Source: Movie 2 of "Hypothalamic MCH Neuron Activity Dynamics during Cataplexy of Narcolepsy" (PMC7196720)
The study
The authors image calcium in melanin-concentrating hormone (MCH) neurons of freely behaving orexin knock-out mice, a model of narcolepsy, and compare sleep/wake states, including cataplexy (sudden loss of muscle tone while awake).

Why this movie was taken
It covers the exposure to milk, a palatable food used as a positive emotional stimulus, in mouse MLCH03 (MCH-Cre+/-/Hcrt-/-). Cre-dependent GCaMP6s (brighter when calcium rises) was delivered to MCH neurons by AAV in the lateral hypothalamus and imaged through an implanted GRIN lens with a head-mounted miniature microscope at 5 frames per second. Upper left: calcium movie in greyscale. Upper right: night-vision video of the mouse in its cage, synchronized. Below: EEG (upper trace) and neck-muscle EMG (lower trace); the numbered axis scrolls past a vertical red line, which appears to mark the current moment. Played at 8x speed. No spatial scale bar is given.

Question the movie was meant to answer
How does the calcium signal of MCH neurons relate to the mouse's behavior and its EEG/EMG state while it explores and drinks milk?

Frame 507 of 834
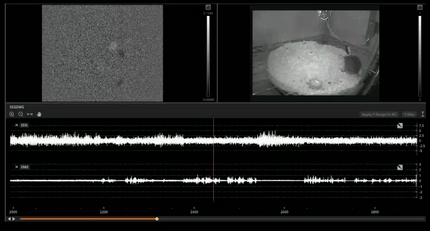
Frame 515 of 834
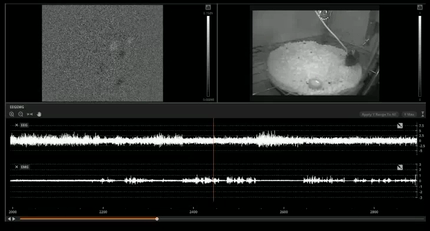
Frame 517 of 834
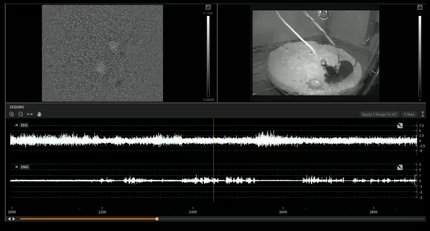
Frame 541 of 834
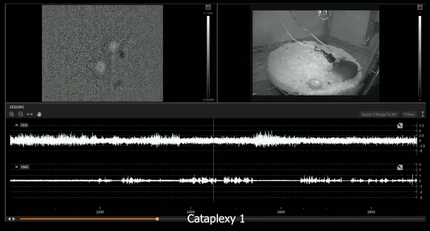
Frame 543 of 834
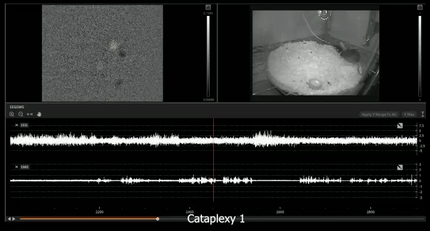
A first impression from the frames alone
MCH activity shuts down in sequence before muscle tone is lost. Seen: the middle cell drops from strongly bright to near noise in a second or two at about 2453, while the mouse walks and EMG bursts continue. The upper cell then fades steadily and reaches the noise as EMG goes flat at about 2458. Elsewhere in waking these cells follow EMG with a delay, so a decline that starts before the EMG loss is out of keeping with a simple motor echo. Inference: falling arousal, or inhibition from circuits that start cataplexy, may reach these cells before the motoneurons. The mouse settles only a second or two before atonia, so slowing movement could explain the last part of the fade but less easily the middle cell's drop.

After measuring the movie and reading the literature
Hypothalamic cells quiet as in ordinary pauses
In one attack in a narcoleptic mouse, two hypothalamic cells dimmed one after the other 2 to 5 seconds before the muscles went slack, but they usually dim in that order whenever the mouse's movement eases, and the dimming follows an earlier lull in movement, so nothing here marks it as an early step of the attack.

The claim needs onset-aligned calcium over many attacks, and that cannot be run: one usable attack is shown. What can be tested is whether this attack differs from ordinary easing of movement in the same two cells.

The dimming is real. The middle cell falls from 35 to -4 over frames 541-549 and the upper from 34 to 2 over 547-565, with patch noise about 1.8. Half-fall precedes the final EMG loss by 5.3 s and 2.1 s. The display gives one calcium image per 1.5 s and one EMG pixel per 2.2 s, so the second lead is barely resolved.

The description is partly wrong. EMG peaks at frame 527, sinks to a trough at 544-548, and only then shows one small last burst. Against that earlier fall the cells lag, by 0.5 and 3.7 s. The middle cell's drop sits in a lull.

The order is ordinary. Away from the attack EMG falls six times. In one the upper cell scarcely changes; in the other five the middle cell leads the upper in four and ties in one. Two later pauses show it by eye. Upper-cell decay is 3.4 s here and 2.2-5.0 s in four other falls.

The timing is largely predictable from movement. Calcium trails EMG by about 3-5 s elsewhere. A lagged-EMG model fitted elsewhere predicts the approach to the attack, with r 0.84 and 0.72 over ten images, matched by 1.4% and 0% of shifted controls. It explains only about 35-44% of training variance.

Three results go the other way. Measured to the final EMG loss, the leads are the longest in the movie: in ordinary falls the upper cell never leads (0 of 6) and the middle leads in 2 of 6, by at most 3.2 s. Neither cell answers the last small burst, though the residuals (-1.2, -1.6 SD) are within scatter. And no stop was matched for speed. So early inhibition is not excluded; it is simply not needed.

Movie 3 shows no such sequence, and its middle cell brightens once in the flat EMG; Figure 2E agrees that the cells were quiet beforehand. Movie 1 is sleep.

The paper plots this event in Figure 2D and the graphical abstract, with the trace down before the cataplexy bar, and concludes that pre-cataplexy activity resembles ordinary waking. A pre-onset peak and fall is also published for putative orexin neurons (PMC8896372).

Seen: timing, order, lag. Untested: what causes them. Aligning the paper's 12 attacks to EMG loss at 5 frames per second, against speed-matched pauses, would decide it.

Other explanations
1. Early inhibition of MCH cells by cataplexy circuits. For: both cells near baseline when EMG goes flat; largest leads of all falls to the final EMG loss; no response to the last burst. Against: lag, not lead, relative to the EMG fall at f541; same order in 4 of 5 ordinary falls; residuals within scatter; one event; no repeat in movie 3. Needs onset alignment over the 12 attacks, which cannot be run here. About 11%.
2. Falling arousal. For: timing is compatible. Against: not separable from slowing movement here; no EEG measure of those seconds was made, so untested. About 5%.
3. Clock offset between panels. For: display coarseness of 1.5-2.2 s. Against: behaviour motion and EMG agree to about 0.5 s; the paper states TTL synchronisation. The calcium clock cannot be checked from pixels. About 3%.
4. Focus shift or motion artefact. Against: the cells fall at different times and background stays at 89-90. About 1%.
5. Slow GCaMP6s decay shapes the upper cell's fade; it is part of the best explanation (inference).

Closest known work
PMC7196720 (source, opened in full) is nearest: it plots this event, reports low MCH calcium in cataplexy and pre-cataplexy activation like ordinary waking. Left as new: only a per-event timing against EMG and the middle-before-upper order in two cells, which is ordinary here too.
PMC8896372 (opened by passages): putative orexin neurons in orexin-knockout mice peak about 10 s before cataplexy-like onset and then fall. Same: pre-onset rise, then low in the episode. Differs: orexin cells, population photometry.
PMC4844703 (opened by passages): MCH population bursts in waking, correlated with novelty exploration. Differs: no cataplexy, no single cells.
PMC8019792 (opened by passages): review, MCH cells active in self-paced exploration. Differs: no cataplexy timing in the passages read.
PMC7173968 (opened by passages): losing MCH as well as orexin cells worsens cataplexy. Differs: no MCH recording in the passages found.
PMC6703899 (abstract only): amygdala GABA cells active around cataplexy. Differs: cell type and sign.

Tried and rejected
First EMG rebuild counted only high-amplitude rows and missed the last small burst; redone. Focus/motion artefact: rejected. Movie 3 as a replicate: label about f749-807 but EMG flat only about f776-796; upper cell inactive. Automatic label detection failed on movie 3. My first draft called two later pauses full matches; measured, they match in order and speed, but only the first shows the middle cell leading EMG (3.2 s) and neither shows the upper cell leading, so that claim was narrowed. Matching pauses for walking speed was not done. A search for the wild-type MCH imaging study did not return it.

